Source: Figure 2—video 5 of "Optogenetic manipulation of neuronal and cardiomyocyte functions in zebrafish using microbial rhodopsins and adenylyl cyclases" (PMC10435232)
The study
The authors express light-sensitive microbial proteins in chosen cells of zebrafish larvae, stimulate those cells with light, and compare how the tools perform in hindbrain neurons and in the heart.

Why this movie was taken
It is one of a set with one movie per channelrhodopsin. CoChR, a light-gated cation channel from an alga, is included as an established tool for comparison. The 3-day-old larva is Tg(vsx2:GAL4FF);Tg(UAS:CoChR-tdTomato), with CoChR fused to the red protein tdTomato in hindbrain reticulospinal V2a neurons, a group previously linked to locomotion. It is embedded in agarose with the tail cut free. The hindbrain is lit with 470 nm light for 100 ms (0.4 mW/mm² in the assay); a blue circle marks the stimulus. Single grey view by infrared camera (67 fps in the methods); fluorescence is not shown. The printed clock runs from -2.016 s to 2.166 s, with stimulation expected at about 0. No scale bar.

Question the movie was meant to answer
Does a brief light pulse to the hindbrain affect the larva's behaviour, and if so, how and when?

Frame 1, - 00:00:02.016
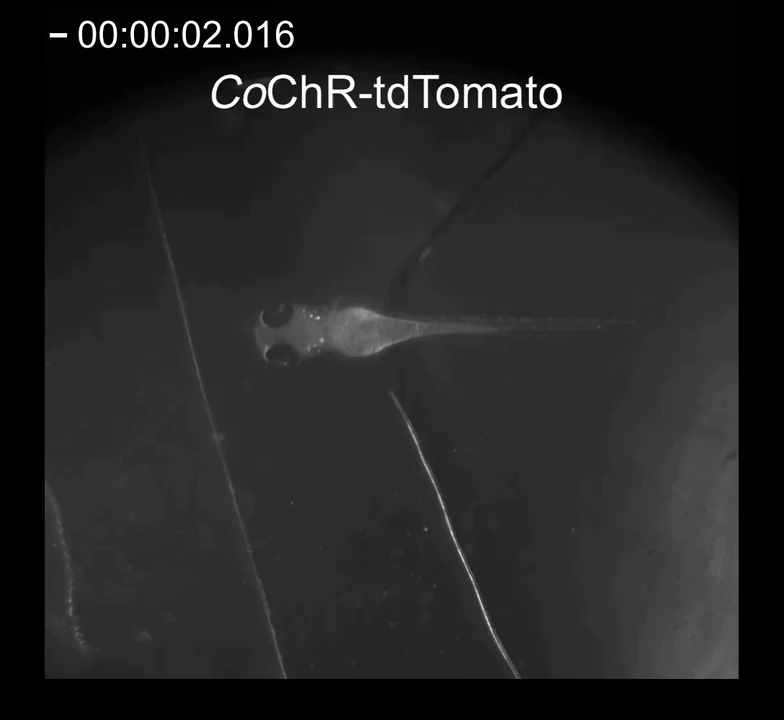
The larva's swimming circuit appears to be at rest, two seconds before the expected stimulus: the free tail lies straight behind the trunk, with no bend to suggest that muscle on one side is contracting harder than on the other. One frame cannot exclude movement, but it gives the baseline posture.

In zebrafish, reticulospinal V2a neurons are glutamatergic cells in the hindbrain, the region just behind the dark, pigmented eyes. Their axons descend into the spinal cord and excite, directly or through interneurons, the motor neurons that drive the segmental trunk muscles. Spinal circuits, including crossed inhibition, normally make the two sides contract alternately, so bends travel toward the tail tip.

CoChR-tdTomato should sit in the membranes of these V2a neurons, though this infrared view cannot show it. Blue light should open the channel, let cations in and depolarise the cells; infrared illumination should leave it essentially closed. Agarose holds the head and anterior trunk, while the tail, freed by the cut whose edges are probably the oblique lines flanking the trunk, can report motor output. The test is whether 100 ms of V2a excitation is enough to start swimming, how soon, and whether the movement outlasts the light.

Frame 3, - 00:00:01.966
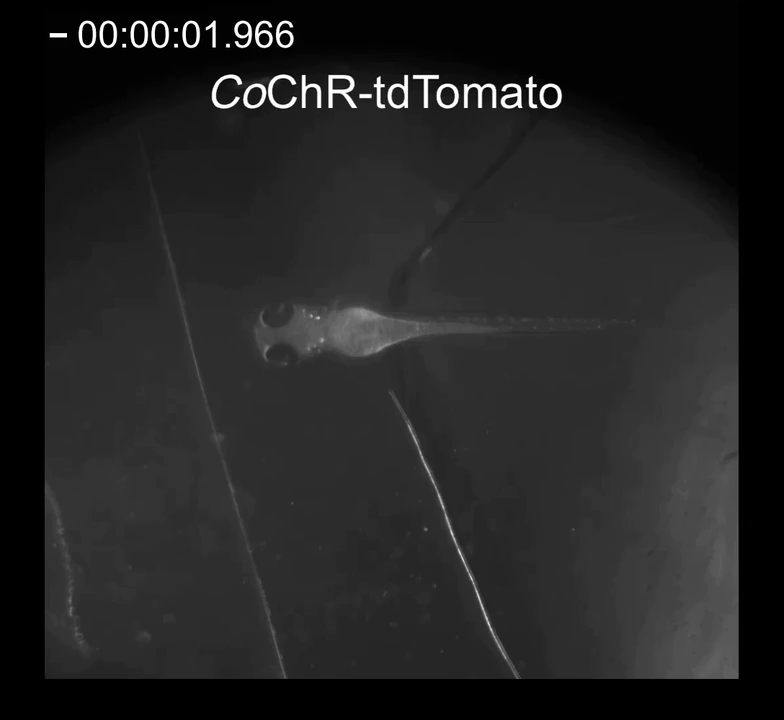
The larva's swimming circuit stays quiet over these 50 ms: the free tail remains straight from trunk to tip, without a bend on either side. This strengthens the earlier reading from a single frame. Zebrafish larvae typically beat their tails at tens of cycles per second when they swim, so an ongoing bout would probably have moved the tail during this interval.

The trunk motor neurons are therefore probably not firing strongly enough to bend the tail, although a still tail cannot tell us whether the V2a neurons are silent or only active below the level needed for movement. No stimulus mark is present, and the infrared light used for viewing has not visibly triggered movement so far. Larvae also swim spontaneously in separate bouts, so a longer quiet baseline is needed before a later movement can be credited to CoChR.

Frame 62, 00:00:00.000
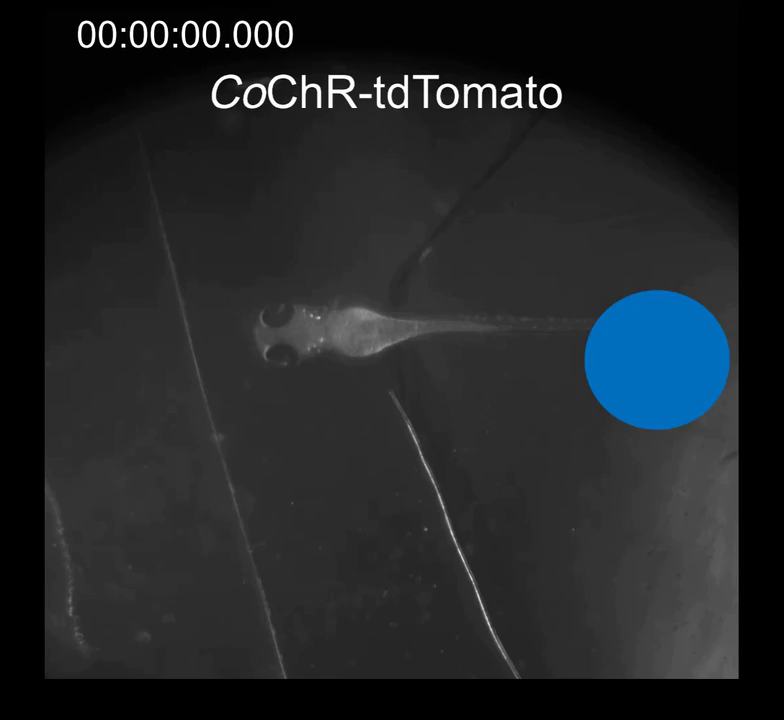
The larva enters the light pulse with its swimming circuit at rest: the tail held the same straight posture in every recorded image across the preceding two seconds, so no spontaneous bout or twitch is evident. Movement soon after this point can now be tied more confidently to the light.

The stimulus mark has just appeared. It is a drawn indicator covering the tail tip, and the light itself is aimed at the hindbrain. CoChR in the V2a neurons should now be opening; in larval zebrafish motor neurons the currents of such channels peak within about 4-5 ms (PMC7170653). The visible tail has not bent yet, which fits the steps still ahead: the V2a neurons must reach spike threshold, their spikes must travel down to the spinal cord, and motor neurons must then be recruited and muscle must contract. This frame therefore marks the start for measuring latency, and cannot show whether the stimulus will succeed.

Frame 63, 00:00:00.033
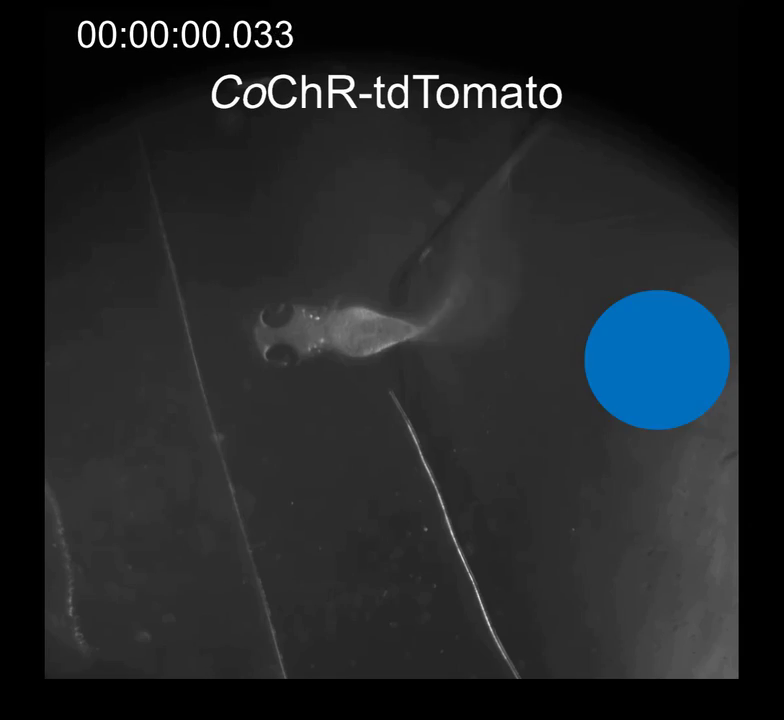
The larva's swimming circuit has switched on: within 33 ms of the stimulus mark, with the pulse still on, the free tail has swung strongly to one side. The bend starts just behind the held trunk while the head stays still, so muscle at the front of the free tail is contracting much harder on one side. The tail blurs because it moves during the exposure, and its end lies near the agarose cut, which may limit the swing.

CoChR current has probably brought the V2a neurons to threshold, and their descending spikes have recruited spinal motor neurons. Vision-driven responses to light changes in larvae usually take longer, often hundreds of milliseconds, so this delay favours direct activation, though only an opsin-negative sibling could exclude other light sensing.

The one-sided bend may reflect uneven V2a drive, with crossed inhibition silencing the opposite side. A return bend would be needed to call this swimming.

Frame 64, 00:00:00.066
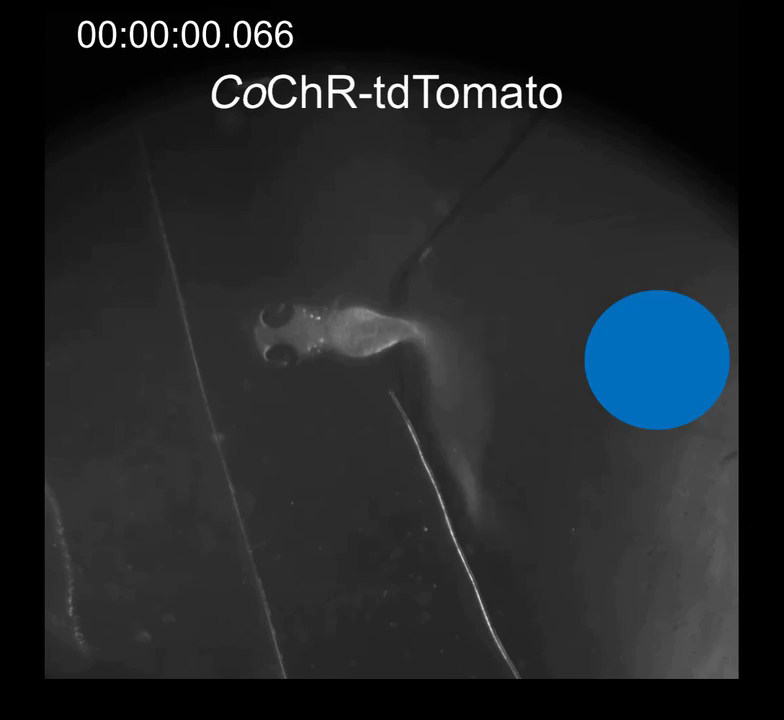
The spinal circuit has handed the contraction over to the opposite side: between 33 and 66 ms the free tail has crossed the midline and now bends steeply the other way, still within the 100 ms pulse. This is the return bend that a swimming interpretation required, and it weakens my suggestion of uneven V2a drive, since lasting one-sided excitation would have tended to hold the first bend.

More likely, CoChR keeps the V2a neurons depolarised while spinal circuits turn that excitation into left-right alternation through crossed inhibition. Elastic recoil could straighten the tail, but would hardly drive such a large bend past the midline. The bend is sharpest just behind the held trunk, while the blurred far tail trails behind, as expected from a wave moving tailward, though water drag could add to this.

Two opposite bends cannot give a beat frequency, because extra beats could fall between these moments.

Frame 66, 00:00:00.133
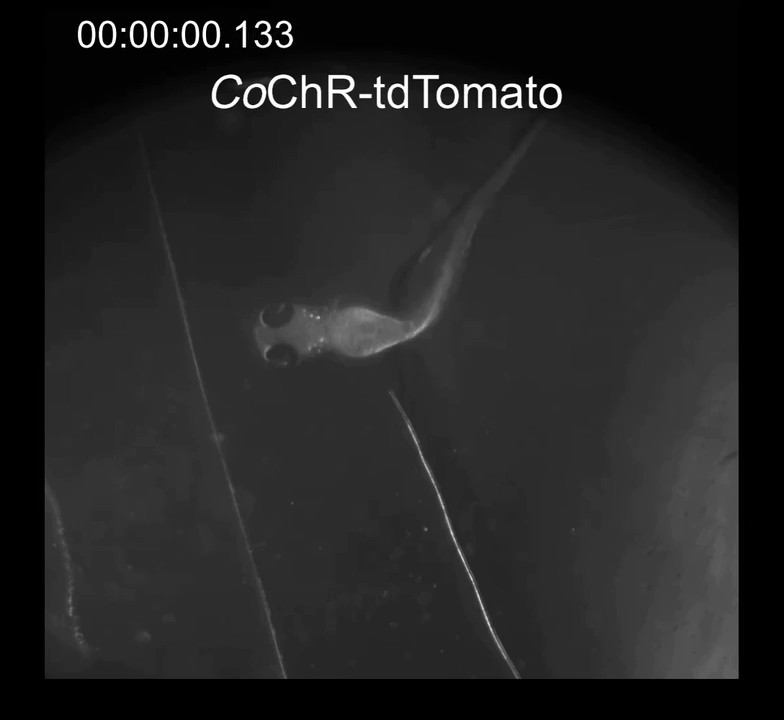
The spinal circuit has reversed the tail again: by 133 ms it is bent back toward the side of the first bend, and the stimulus mark, still present at 100 ms, is gone. Three bends on alternating sides make rhythmic left-right output more likely than a twitch with one rebound, and imply at least about one cycle per 100 ms. The apparent hold of the second bend from 66 to 100 ms is a repeated image, so it is no evidence of sustained contraction.

The near tail curves sharply while the far tail turns slightly the other way, as a tailward-travelling wave would produce, though contact with the agarose cut alongside could also shape it.

Movement now extends just beyond the light. In larval zebrafish motor neurons CoChR current decays with a time constant of roughly 12-20 ms (PMC7170653), so some leftover current could still depolarise the V2a neurons at this moment if they behave alike. Muscle relaxation also takes time, so this does not yet show that the spinal circuit is sustaining itself.

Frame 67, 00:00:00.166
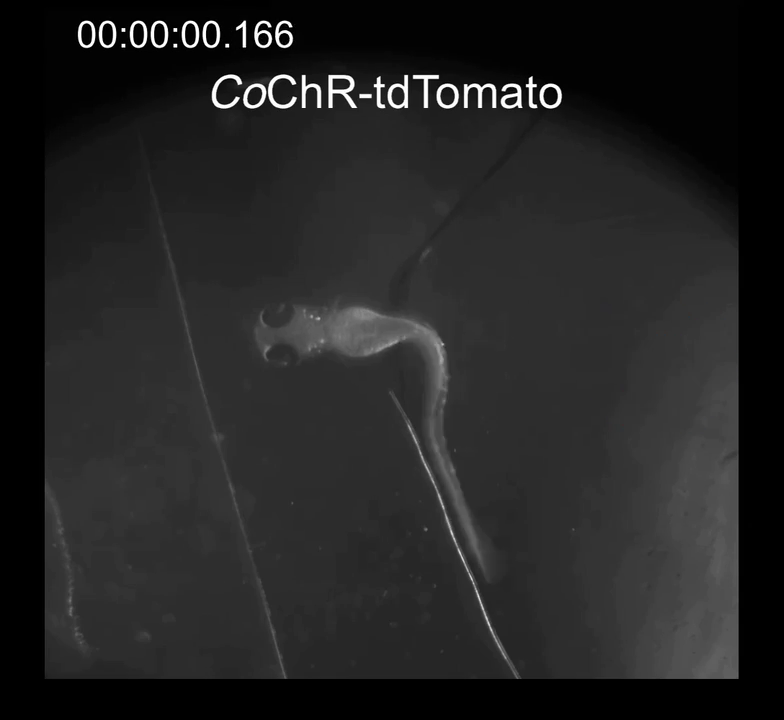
The spinal circuit has recruited the opposite side again: between 133 and 166 ms the tail swings across the midline into a fourth alternating bend, turning nearly at right angles just behind the held trunk. A full side-to-side sweep within one image interval, about 33-40 ms, suggests a beat of roughly 12-15 Hz or faster, though sparse sampling may miss beats.

This stroke begins after the light mark has gone, so slow relaxation of muscle already active during the pulse cannot easily explain it. The opposite muscles were probably newly activated, which answers part of my earlier reservation. A small remainder of CoChR current could still be depolarising the V2a neurons, so a self-sustained spinal rhythm remains unproven.

The far tail curves slightly against the near bend, making a shallow S that fits a tailward-travelling wave. It also lies along the agarose edge, which may straighten it. The tail is sharper than before, so it is probably slowing near a turning point.

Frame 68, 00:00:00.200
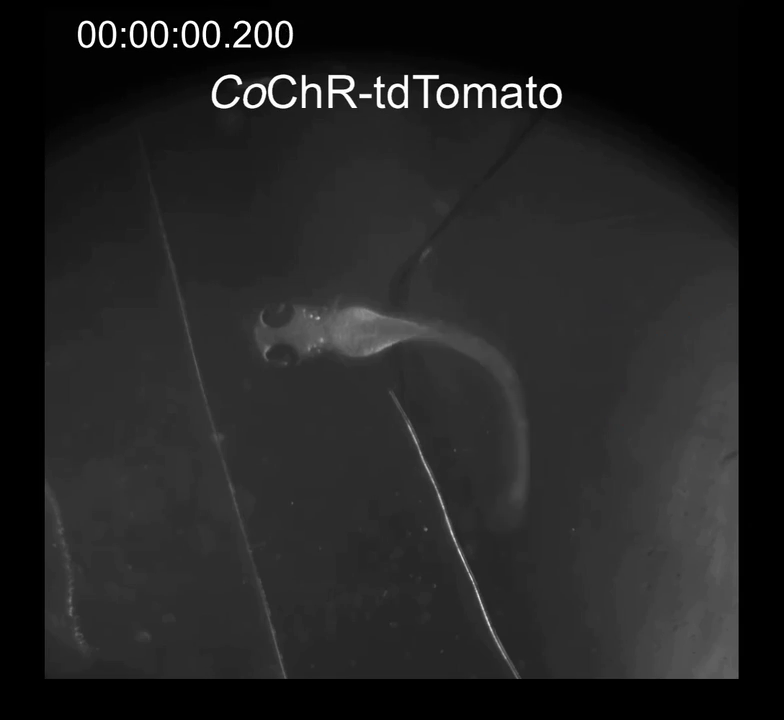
The trunk muscles are probably passing the fourth bend toward the tail tip: between 166 and 200 ms the sharp curve just behind the held trunk opens out, and the middle and far tail now curl toward that same side. Front segments have probably relaxed, perhaps with opposite muscle starting to pull, while later segments are still contracting. This supports the tailward-travelling wave, and because the tail now stands clear of the agarose edge, contact there cannot easily explain the curve. Drag could still contribute, by making the far tail lag as its base swings back.

The tail has not crossed the midline, so this bend may be outlasting the 33 ms sweep before it, although an unseen beat in between is possible. Blur shows that it is still moving, about 100 ms after the pulse should have ended. Motor output thus clearly outlasts the light. If CoChR closes here as it does in larval motor neurons, with a time constant of roughly 12-20 ms (PMC7170653), little current should remain, which favours activity maintained by hindbrain or spinal circuits.

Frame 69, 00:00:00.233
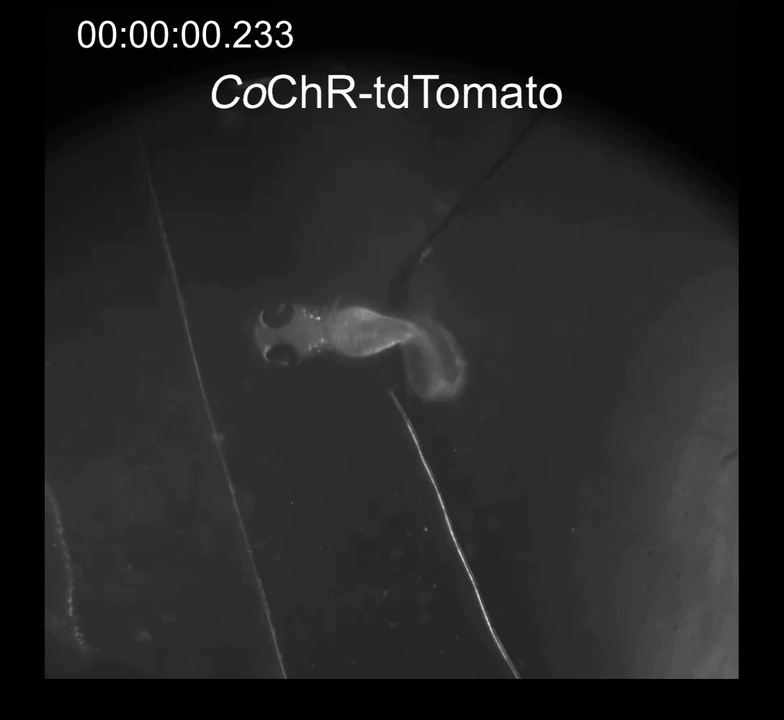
The trunk muscles on the side of the fourth bend are probably now contracting far more strongly: between 200 and 233 ms the broad curve tightens until the free tail is folded into a compact loop just behind the held trunk. The far tail is too blurred to trace, so the tip may have curled back toward the body, and some of the shortening could come from tilting out of the focal plane.

Such a fold probably needs many segments contracting on one side almost together, beyond the shallow bends of gentle swimming. It resembles a coil, or the struggling that larvae show when held, in which bends can travel from tail to head. My tailward-wave reading is less secure here, because the sharpest curvature has moved back toward the trunk, though an unseen beat could explain that too.

About 130 ms after the light should have ended, motor output remains vigorous, so it is not simply fading with the pulse. By then residual CoChR current is probably slight, so continuing circuit activity and sensory feedback from the bending tail are the likelier drivers.

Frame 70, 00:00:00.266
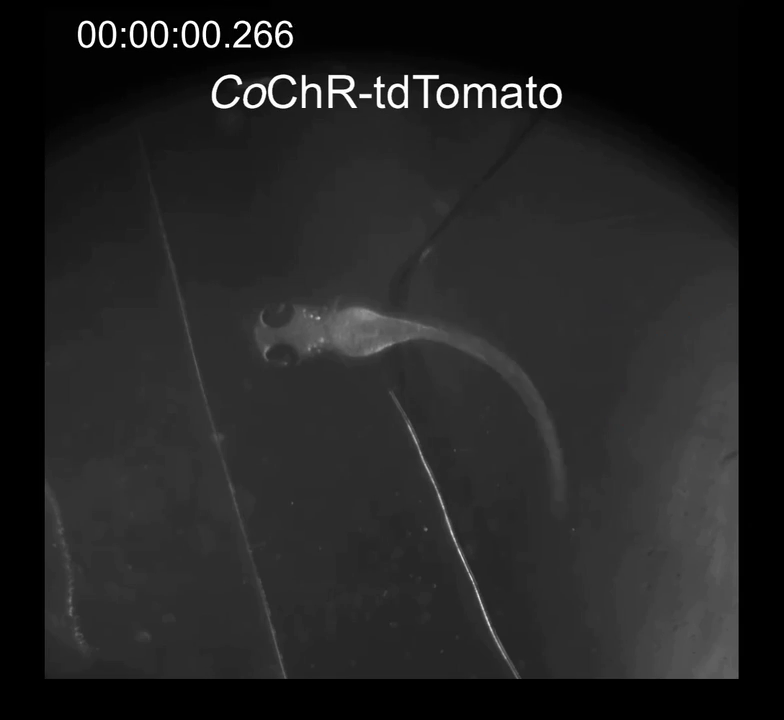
The trunk muscles are releasing the extreme fold: between 233 and 266 ms the compact loop opens into a smooth, shallower arc toward the same side. The segments just behind the held trunk have nearly straightened, while the middle tail remains curved, so front muscle has probably relaxed first and later segments are still contracting or have yet to recoil. This restores some support for a tailward-travelling bend, though passive elasticity and water drag could produce a similar unfolding.

The tail has not crossed the midline, so this frame gives no evidence of a new opposite contraction; an unseen beat remains possible. The sharper outline, with blur mainly toward the tip, suggests slower movement than during the fold. About 166 ms after the light should have ended, the motor response persists, but whether it is ending or only between strokes depends on what the opposite side does next.

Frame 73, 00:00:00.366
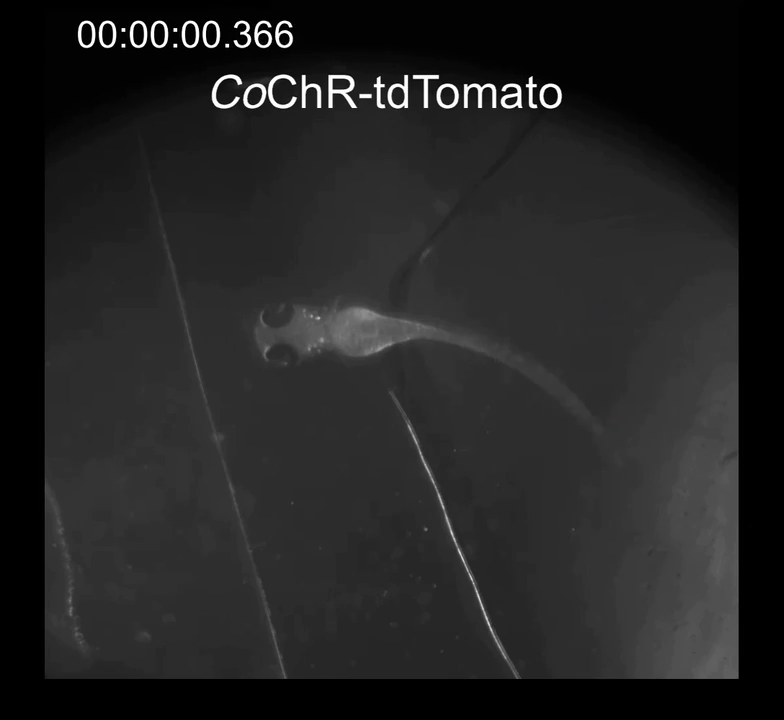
The larva's trunk muscles appear to be letting go, and the bout is probably ending. Over 100 ms the tail eases from a deep arc to a shallower one on the same side, without reaching the midline. Earlier, the tail made a full side-to-side sweep within 33 ms, so opposite muscle is now contracting weakly, if at all. This makes an ending more likely than a pause between strokes, the choice left open in the last note. The tight fold before it opened within about 33 ms, much faster than this arc is opening, so opposite muscle perhaps helped to break the fold.

The arc opens along its whole length, as expected if active force is fading and the elastic body is recoiling through the water, although weak opposite contraction could add to this. Motor neurons on the bent side are therefore probably firing less. CoChR current has probably been gone for some time, so the end more likely reflects circuit activity running down or being stopped by inhibition; the tail cannot distinguish these. About 266 ms after the light should have ended, the remaining movement may be largely passive.

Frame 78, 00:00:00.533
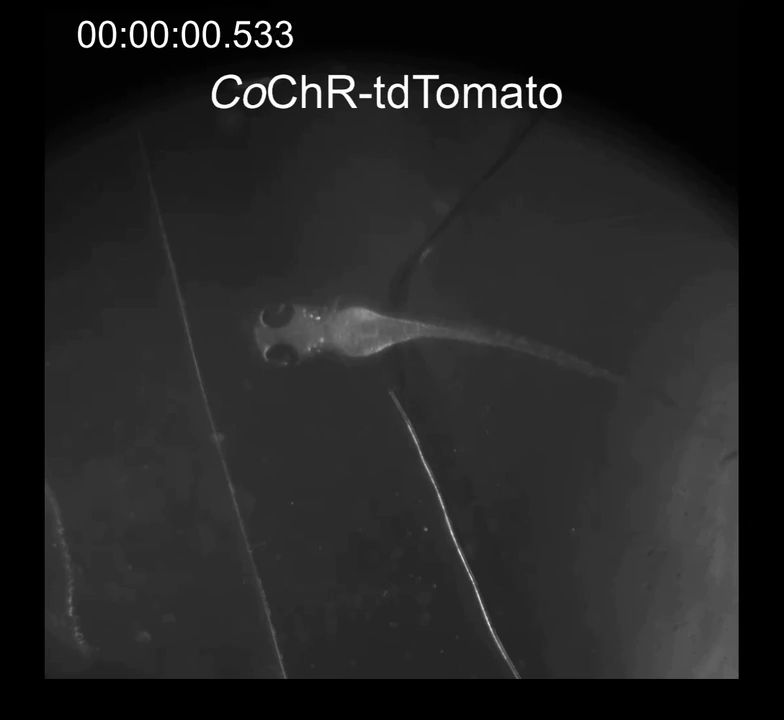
The rhythmic bending has stopped, and the trunk muscles are settling toward rest. Over these 167 ms the tail drifts back toward the midline in one direction, without a new bend to either side. About three quarters of this return comes in the first 70 ms or so; the tail then slows without stopping, and the far tail still keeps a little under half of the sideways offset it had at 366 ms.

A fast start that fades as the bend shrinks is what a damped elastic body would do as it recoils through water, so this supports the earlier reading that the movement is largely passive. A fresh opposite stroke would probably have carried the tail across the midline.

The remaining curve could be slow tissue recoil or weak motor neuron firing on the bent side, perhaps from lingering V2a activity; posture alone cannot separate them. The vigorous response to the 100 ms pulse therefore lasted roughly 0.3 s, so it was self-limited rather than a lasting switch into swimming.

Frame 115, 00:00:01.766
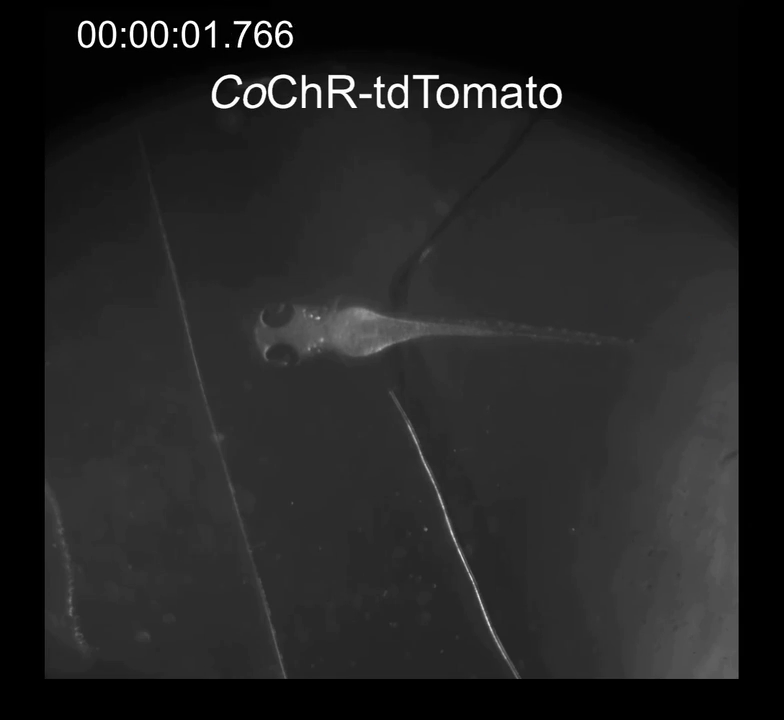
The larva's tail is returning toward rest, with no sign of a second bout. Over these 1.2 s the shallow curve left after the last bend eases out in one direction: about 60% of the change comes in the first 0.4 s, and the rest creeps in ever more slowly. The tail is nearly straight without having crossed the midline, but its far end still sits about 5% of body length to the side of its resting position.

This tail is slower than recoil against water alone would probably be, since the larger bend opened within a few tenths of a second. Slow viscoelastic recovery of muscle and skin could explain it, as could weak, fading motor neuron firing on the bent side as V2a drive declines. Posture cannot separate these.

The drift is smooth through every recorded image, so a second bout, even a brief one, is very unlikely. One 100 ms pulse thus evoked one bout, followed by quiet. Whether the circuit could be triggered again was not tested here.

